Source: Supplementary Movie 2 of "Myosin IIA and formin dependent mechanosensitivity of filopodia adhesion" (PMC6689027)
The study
The authors induce filopodia in cultured cells by overexpressing myosin X, a motor protein already known to localise to filopodia tips. They test how myosin II, formins and pulling forces relate to filopodia dynamics and to their adhesion to the extracellular matrix.

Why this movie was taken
It shows a living Cos-7 cell (African green monkey fibroblast-like line) expressing GFP-myosin X, with no myosin II construct added. Cos-7 cells naturally express myosin IIB and IIC but not myosin IIA, so this is the comparison for cells given extra myosin II constructs. Cells were plated on fibronectin-coated glass. Single panel, spinning disk confocal; GFP-myosin X is displayed in red. Actin and the membrane are not labelled separately. The printed clock runs from 00:00 to 04:08, read as min:s; with 125 frames this is about 2 s per frame. Scale bar 2 µm.

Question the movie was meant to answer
How do myosin X-induced filopodia at the cell edge behave over about 4 min in cells without myosin IIA?

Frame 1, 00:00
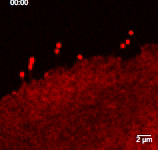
The edge of this Cos-7 cell carries several short filopodia, each a membrane finger that is normally supported by a bundle of parallel actin filaments with their growing barbed ends at the tip. Myosin X walks toward those ends and gathers there, so the bright GFP-myosin X spots 1 to 4 µm beyond the edge report tips. The shafts are nearly invisible because actin and membrane are unlabelled, though faint signal links two of the leftmost tips to the cell body. The diffuse signal inside the cell is probably myosin X that is not concentrated at tips.

In other work, formins add actin at the tip while actin flows rearward, and the balance sets length; myosin X also binds integrins, which could couple the tip to fibronectin. Myosin II at the filopodium base may supply pull on that linkage. This cell has IIB and IIC but no IIA, so the movie asks whether its filopodia stay put, grow or retract.

At the start, some myosin X is already out at tips, and weaker spots sit right on the edge, possibly nascent or retracted filopodia. One cluster is elongated and others are paired along a line, which could mean neighbouring tips or a second cluster on one shaft. A single frame cannot show whether any tip is moving or adherent.

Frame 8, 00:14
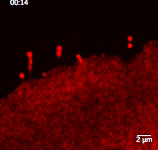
The filopodia are behaving independently, and myosin X is redistributing along at least one of them. On the elongated filopodium, the leading myosin X moves outward about 0.8 µm, mostly after 00:04, while the trailing end stays put and the cluster draws out into a beaded streak. This probably reflects tip extension by actin assembly, with some myosin X left behind on the shaft, though motors walking along an existing shaft could look similar. The neighbouring filopodium's double cluster instead drops slightly toward the cell, and the leftmost tip barely moves.

Toward the far side, one tip fades within about 8 s without travelling back, and its spot spreads as it dims. That blur suggests the tip lifted out of the focal plane and so was not held to the glass, though some myosin X may also have dispersed. The pair beside it swings sideways with similar spacing, favouring two clusters on one flexible filopodium; such movement suggests weak anchorage, but adhesion is not measured here. By 00:14 the spot at the cell edge splits into two, and a fainter spot now sits just outside the edge, perhaps a nascent filopodium.

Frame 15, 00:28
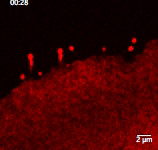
The cell is now sending out new filopodia while the older ones give back a little length. The spot that split at the edge was a nascent filopodium: its leading myosin X travels outward about 1.5 µm, at roughly 0.14 µm/s at first and then more slowly, while the trailing cluster stays at the edge and fades into it. A second, fainter tip emerges farther along, mostly after 00:18, and advances almost 1 µm as its signal strengthens. Actin assembly at the barbed ends probably drives both, with myosin X riding and gathering at the tips.

The two streaked filopodia slip back about 0.3 µm, consistent with rearward actin flow slightly outpacing assembly, although bending could contribute. The small spot near the leftmost tips drifts sideways along the edge.

In the far pair, a faint shaft briefly links the lower cluster to the cell. The clusters move differently and separate slightly, which weakens the earlier single-filopodium reading without excluding it.

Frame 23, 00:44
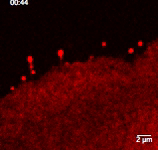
The cell keeps turning over its filopodia: it starts new ones while older ones slowly shorten. The fast-growing tip dims sharply between about 00:30 and 00:38, but its spot blurs as it fades, creeps slightly outward and leaves a faint haze in place at 00:44. The tip has therefore probably lifted off the focal plane, a sign that it was not held to the glass; neither retraction nor outright loss of its myosin X is seen. The later-born tip still advances about 0.7 µm and brightens, consistent with continued actin assembly. Weak myosin X spots form at two mid-edge sites from about 00:34 to 00:36, probably nascent filopodia. At the left end, an edge spot also sharpens from about 00:34 and becomes the new leftmost tip.

Both streaked filopodia draw back another 0.2 to 0.4 µm, and one streak condenses toward its tip, as if trailing motors were catching up with the retreating end. The small spot beside the leftmost filopodia sweeps about 1 µm sideways to the neighbouring shaft, suggesting a poorly anchored tip.

In the far pair, the outer cluster swings about 1 µm while the inner one slips only about 0.3 µm and their spacing grows, so two separate filopodia now look likelier than one.

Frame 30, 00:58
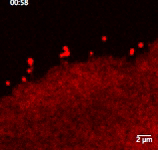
Filopodial growth and shortening continue side by side, and the filopodium whose tip had blurred away comes back into view. Between 00:44 and 00:48, an elongated myosin X cluster appears where that tip's haze had been and swings in against the right-hand streaked filopodium. That filopodium's own compact cluster stays put above its faint shaft, so the three-lobed hook seen by 00:52 is best read as two overlapping filopodia. A tip that lifts, returns and swings is probably not anchored, and it kept its myosin X throughout.

The new leftmost tip moves about 1 µm outward, clear of the cell. The later-born tip gains another 0.8 µm at a steady 0.06 µm/s, consistent with continued actin assembly. One edge spot seen earlier proves to be a nascent filopodium: its myosin X condenses and moves out about 0.6 µm. The other sharpens briefly under the hook, then fades, either an aborted start or the base of the returning filopodium.

The left streaked filopodium draws back about 0.3 µm. Its lower cluster crosses sideways past the faint shaft, so it probably belongs to a separate, poorly anchored filopodium, not to motors trailing on that shaft. The far pair barely moves.

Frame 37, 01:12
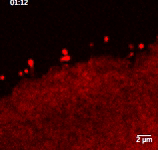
The cell now extends several filopodia at once while the overlapping hooked pair shortens, so growth and retraction are set filopodium by filopodium. The leftmost tip advances about 1.1 µm (0.08 µm/s), the neighbouring tip at the edge about 1 µm, and the nascent filopodium mid-edge about 1.2 µm, all consistent with actin assembly at barbed ends. The mid-edge tip dims as it goes, so it may be losing myosin X or starting to lift out of focus. The later-born tip stalls by about 01:04 and then slips back slightly.

The hooked clusters open into a round outer spot and a bar, both drawn 0.5 to 0.7 µm toward the cell. Both filopodia come back together; rearward actin flow, perhaps helped by myosin IIB or IIC, could do it.

In the far pair, the inner cluster splits: one part moves out about 0.8 µm and the other back about 0.4 µm, both dimming. Probably a tip is extending while myosin X left on the shaft rides rearward flow.

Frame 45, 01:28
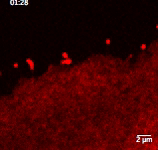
The cell keeps extending some filopodia while others shorten slowly. The leftmost tip carries on until it slides out of the imaged field by about 01:28, and its neighbour gains about 1.4 µm at a steady 0.09 µm/s, probably by barbed-end actin assembly. A tip at the far margin, cut by the limit of the field, comes into view from 01:14 and moves about 1.3 µm outward as it brightens. It is only partly seen, so it could be growing or sweeping into view.

The hooked clusters slip back together by about 0.4 µm, more slowly than before, and the later-born tip also gives back about 0.4 µm. Rearward flow outpacing assembly would explain both.

The small spot beside the left streaked filopodium holds still until 01:22, then is gone by 01:24 as the lower shaft gains a bright segment. It most likely swept about 1 µm sideways onto that shaft, again suggesting a poorly anchored tip.

The mid-edge tip fades while still moving outward. Its spot spreads as it dims, and a faint blur drifts on after 01:20, so the filopodium has probably lifted off the focal plane with myosin X still at its tip. The outward part of the split cluster vanishes by 01:18 without retreating; motor loss or a lift out of focus could explain it.

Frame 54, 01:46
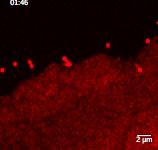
The cell is shortening its mid-edge filopodia while far-side ones still grow, and one myosin X-rich structure appears over the cell body. The later-born tip slips back steadily by 0.5 µm (about 0.03 µm/s), and the hooked clusters retreat 0.4 to 0.5 µm as the inner bar condenses, consistent with rearward actin flow outpacing assembly. At the far side one tip advances about 1 µm, probably by continued barbed-end assembly. The tip outside the left streak gains about 0.4 µm until 01:36, then begins to slip back, so a single filopodium can switch state within seconds. Beside it, a tip re-enters the imaged field from 01:44, probably the one that left earlier.

The remaining faint tip near the far notch fades nearly in place. By 01:44 a spot appears inside the cell outline there, and by 01:46 it is bright, about 0.4 µm deeper, with a short tail toward the edge. Such abrupt onset suggests an unanchored filopodium folding back over the cell into focus, though rapid myosin X clustering or retraction remains possible.

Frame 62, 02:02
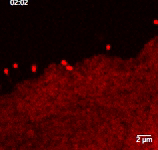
Retraction now dominates along the mid-edge of this cell, with no clear new filopodium starting. The left streaked filopodium slips back and sideways by about 0.7 µm while its two myosin X clusters condense into one. The hooked pair retreats about 0.6 µm, bringing its inner bar to the cell edge. The later-born tip and the left streak's outer neighbour give back only 0.1 to 0.3 µm. Rearward actin flow outpacing assembly fits, but the unequal rates suggest local control of assembly or anchorage. The leftmost tip, just back in the field, instead swings about 0.6 µm sideways.

The myosin X spot over the cell body moves about 0.6 µm deeper by 01:52, trailing a faint line to the edge, then broadens and disappears by 02:00. The line supports a folded filopodium; blurring before loss suggests it left focus, although myosin X dispersal remains possible.

On the far flank, the tip that had just been advancing reverses: it swings against the edge, flattens into a streak by 01:56 and fades away by about 02:00. That filopodium has probably collapsed into the margin, only seconds after it was still growing.

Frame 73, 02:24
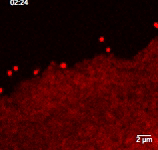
Rearward movement now dominates along this stretch of edge, and one filopodium's retraction reaches its end. The inner bar of the hooked pair breaks up by 02:06, leaving fainter signal inside the margin around 02:10, and is gone by 02:20. That filopodium has probably been absorbed into the cell edge while its myosin X clusters disperse, although focus loss could contribute. The outer spot, the later-born tip and several others move 0.3 to 0.6 µm cellward, mostly near 0.02 µm/s. A shared driver such as rearward actin flow would explain similar rates. The cell margin sinks about half a micrometre beside the hooked pair but holds elsewhere, which argues against stage drift. The tip that had re-entered on the left swings toward its neighbour, narrowing their gap, and a further tip appears at the left limit of the field from 02:06.

A tip appears about 2.5 µm beyond the mid-edge, a blurred haze at 02:02 that sharpens into a bright spot by 02:10, with a faint shaft behind it. Because it comes into focus in place without growing out from the edge, an existing filopodium has probably settled toward the glass, perhaps the mid-edge one that blurred away near 01:20. It then slips back about 0.4 µm like the others.

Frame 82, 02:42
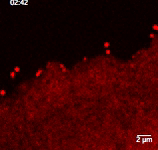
Retraction still dominates along this edge, and the outer member of the hooked pair is nearly absorbed too. Its myosin X cluster stretches along the margin from about 02:30, then dims into two weak spots by 02:42. The shaft has probably collapsed against the edge while its tip cluster disperses, though focus loss could contribute.

The tip that settled into focus beyond the mid-edge comes back about 1 µm, cellward and sideways (0.06 µm/s). The later-born tip nearer the edge slips only about 0.4 µm, so their gap narrows. One shared flow cannot explain that difference; the faster filopodium may also be swinging or less well anchored. The left-side tips give back or drift roughly 0.3 to 0.5 µm, and the left streak's compact cluster draws out again into two lobes, perhaps as some myosin X lags on the shaft.

The cell has not stopped initiating: a small myosin X spot forms at the mid-edge and sharpens by 02:36, probably a nascent filopodium. At the far margin another tip sweeps into view and sideways by nearly 1 µm, consistent with weak anchorage.

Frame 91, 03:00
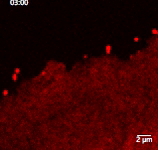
Retraction still leads along this edge, and the cell absorbs another filopodium while starting or repositioning others. The left streak's paired myosin X clusters flatten along the margin by 02:56 and shrink to one weak spot within it by 03:00; the hooked pair's remnants flicker and are gone. These shafts have probably collapsed into the edge as myosin X disperses.

In the mid-edge pair, the outer tip comes back about 0.6 µm, while the inner barely moves, and their signals merge. The inner tip may be better anchored or balancing actin assembly against rearward flow. The left-side tips shift 0.2 to 0.5 µm.

The nascent filopodium goes the other way, advancing about 0.3 µm clear of the edge. At the far margin, the sweeping tip travels another 2.2 µm along the flank and into open space, at about 0.13 µm/s before slowing slightly near 02:52. Pivoting of a poorly anchored shaft, elongation, or both could explain this, since its shaft is not visible.

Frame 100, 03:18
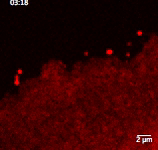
Sideways sweeping now dominates this cell's filopodia, and new outgrowth continues at low levels. The leftmost tip, which entered the field late, travels about 2.1 µm along the edge, roughly 0.12 µm/s, until its myosin X meets the lower of the two neighbouring tips by 03:16. At the far margin, another bright tip travels a similar distance in the opposite direction, moving into open space. Stage drift cannot produce opposite sweeps, so these shafts are probably pivoting with weakly anchored tips, though some elongation could contribute. The tip that swept earlier continues about 1.2 µm more slowly, and its spot dims and begins to spread; it is probably lifting off the focal plane, as a free tip would.

In the mid-edge pair, the outer cluster draws in and merges with the inner one into a compact spot, consistent with further shortening. The left streak's last remnant disperses at the margin.

The nascent filopodium gains another 0.4 µm. Near the far notch, a weak edge spot sharpens and moves about 0.5 µm clear, probably another nascent filopodium.

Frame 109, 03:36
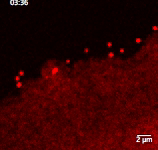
Outgrowth resumes at the mid-edge of this cell, and filopodia that had seemed to merge separate again. The compact myosin X spot there resolves from about 03:24 into two clusters. The outer one advances about 1 µm, fastest between 03:28 and 03:34 (roughly 0.14 µm/s), while the inner slips cellward about 0.4 µm. Two tips had met here, so one of them may be resuming barbed-end assembly, though one advancing tip leaving myosin X on its shaft could look similar. On the left, the joined clusters also part, so the earlier contact was not lasting fusion.

The nascent filopodium gains another 0.4 µm. The far-notch one moves about 1 µm outward and sideways, and a third spot sharpens beside the edge bulge and moves about 0.9 µm clear. The bright far tip instead returns about 1 µm toward the cell, so its excursion reversed, while another tip enters the imaged field at the far margin from about 03:26.

A bright myosin X spot appears over the bulge within 2 s, by 03:36. Like the earlier one, it may be an unanchored filopodium entering focus, but no tip is seen travelling there, so rapid clustering remains possible.

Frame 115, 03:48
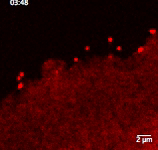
The cell keeps extending its mid-edge filopodia while those on the far flank come back. The outer mid-edge myosin X tip advances another 0.7 µm at about 0.06 µm/s, and from about 03:42 a faint shaft runs from it through the inner cluster, which dims and slips about 0.2 µm into the margin. That alignment favours one filopodium elongating by barbed-end assembly, with myosin X left at its base dispersing. Two tips had met at this site earlier, however, so two aligned filopodia, one growing and one being absorbed, remain possible. The nascent filopodium and the far-notch one gain 0.3 to 0.5 µm, the latter partly sideways.

On the far flank, the returning tip travels about 1.3 µm to the cell edge, fastest in the last 2 s. That late jump is too abrupt for steady rearward flow alone, so the filopodium may have lost anchorage or swung against the margin. The tip beside the bulge sweeps about 1.1 µm along the edge, also suggesting weak anchorage.

The myosin X spot over the bulge fades almost in place, consistent with dispersal or focus loss.

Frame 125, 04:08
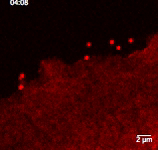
Sideways sweeping and collapse dominate this cell's far flank, while most mid-edge tips change less. One myosin X cluster at the far margin divides at about 03:50: a weak part stays at the margin and fades, and the bright tip travels about 3.4 µm through open space toward the notch, faster at first (roughly 0.2 µm/s). It moves largely along the edge, so a poorly anchored filopodium is probably pivoting, possibly while elongating. The tip that returned to the margin flattens and fades into it by about 04:04, probably a filopodium collapsing as its myosin X disperses.

The mid-edge filopodium's basal cluster disappears by 03:54. Its tip, already stalled, then slips back about 0.4 µm, while the neighbouring far-notch tip holds still and the nascent filopodium gains 0.6 µm. The tip beside the bulge sweeps 1.6 µm along the edge, and on the left the upper two tips close together.

Across the movie, filopodia in this cell stay short, switch state individually, often sweep or collapse, and sometimes drift out of focus and return. That suggests weak anchorage without myosin IIA, but testing its role needs the cells given myosin II constructs.

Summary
This Cos-7 cell maintains a population of short filopodia by replacing and repositioning individual ones. GFP-myosin X gathers near filopodial tips, so its clusters report tip behaviour. Tip position probably reflects barbed-end actin assembly set against rearward actin flow, with adhesion resisting sideways movement; none of these was measured directly.

From 00:00 to about 01:36, outgrowth and shortening ran side by side. Growing tips advanced at roughly 0.06 to 0.14 µm/s, while the two streaked mid-edge filopodia slipped back. From about 01:46 to 03:00, retraction led: tips returned mostly near 0.02 to 0.06 µm/s, and the hooked pair and left streaked filopodium were apparently absorbed into the margin. From about 02:42, sideways sweeps of 2 to 3.4 µm became prominent, while new tips emerged mid-edge and near the far notch. Some tips also crossed the limits of the imaged field. At 04:08 the edge carries about seven or eight bright tips, similar to the start, although many had turned over. Most remain within about 4 µm of the edge.

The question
The movie answers the descriptive question partly. In this cell without myosin IIA, myosin X-induced filopodia stay short and unstable: they grow, stall, retract, sweep sideways, lift out of focus and collapse independently. The 00:00 and 00:58 frames show growth beside shortening; 02:02 and 03:00 show the hooked pair reaching the margin and then gone; frames between 02:42 and 04:08 show the sweeps. These motions suggest weak or short-lived adhesion. They do not show that lack of myosin IIA causes it, because this is one cell with no IIA rescue, adhesion marker or force measurement. Unlabelled shafts also leave some tip identities and lengths uncertain.

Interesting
Several tips vanish without retreating, and they blur as they dim (00:00 to 00:08, 00:30 to 00:38, and around 01:20). One returns at 00:46 beside the hook, and another tip sharpens from a haze at 02:02 to 02:06. Lifting off the glass and settling back explains this better than motor loss, and would mean these tips were not held by adhesions. The blurring is clear, the identity of the returning tips less so; a membrane label with fast z-stacks, or TIRF, would test it.

Outgrowing filopodia can leave a myosin X cluster at their base, which then fades (00:14 to 00:28, and perhaps 03:24 to 03:54, where two filopodia may overlap). In other Cos-7 work, myosin X clusters at the edge before a filopodium forms (PMC5651867), so the base might mark the initiation site. In the second case the tip stalls just before the basal cluster is gone, so loss of that cluster is unlikely to have caused the stall. Photoactivating myosin X at the base, with actin labelled, would show whether it feeds the tip.

The margin reshapes where filopodia are absorbed: between 02:02 and 03:00 a notch deepens by nearly 1 µm at the hooked pair's site, beside an advancing bulge, then partly refills by 04:08. Retracting filopodia may locally alter protrusion, or ruffling may do both. The shape change is clear, causation uncertain; imaging actin and membrane across many collapses, or pulling single filopodia with an optical trap, would help.

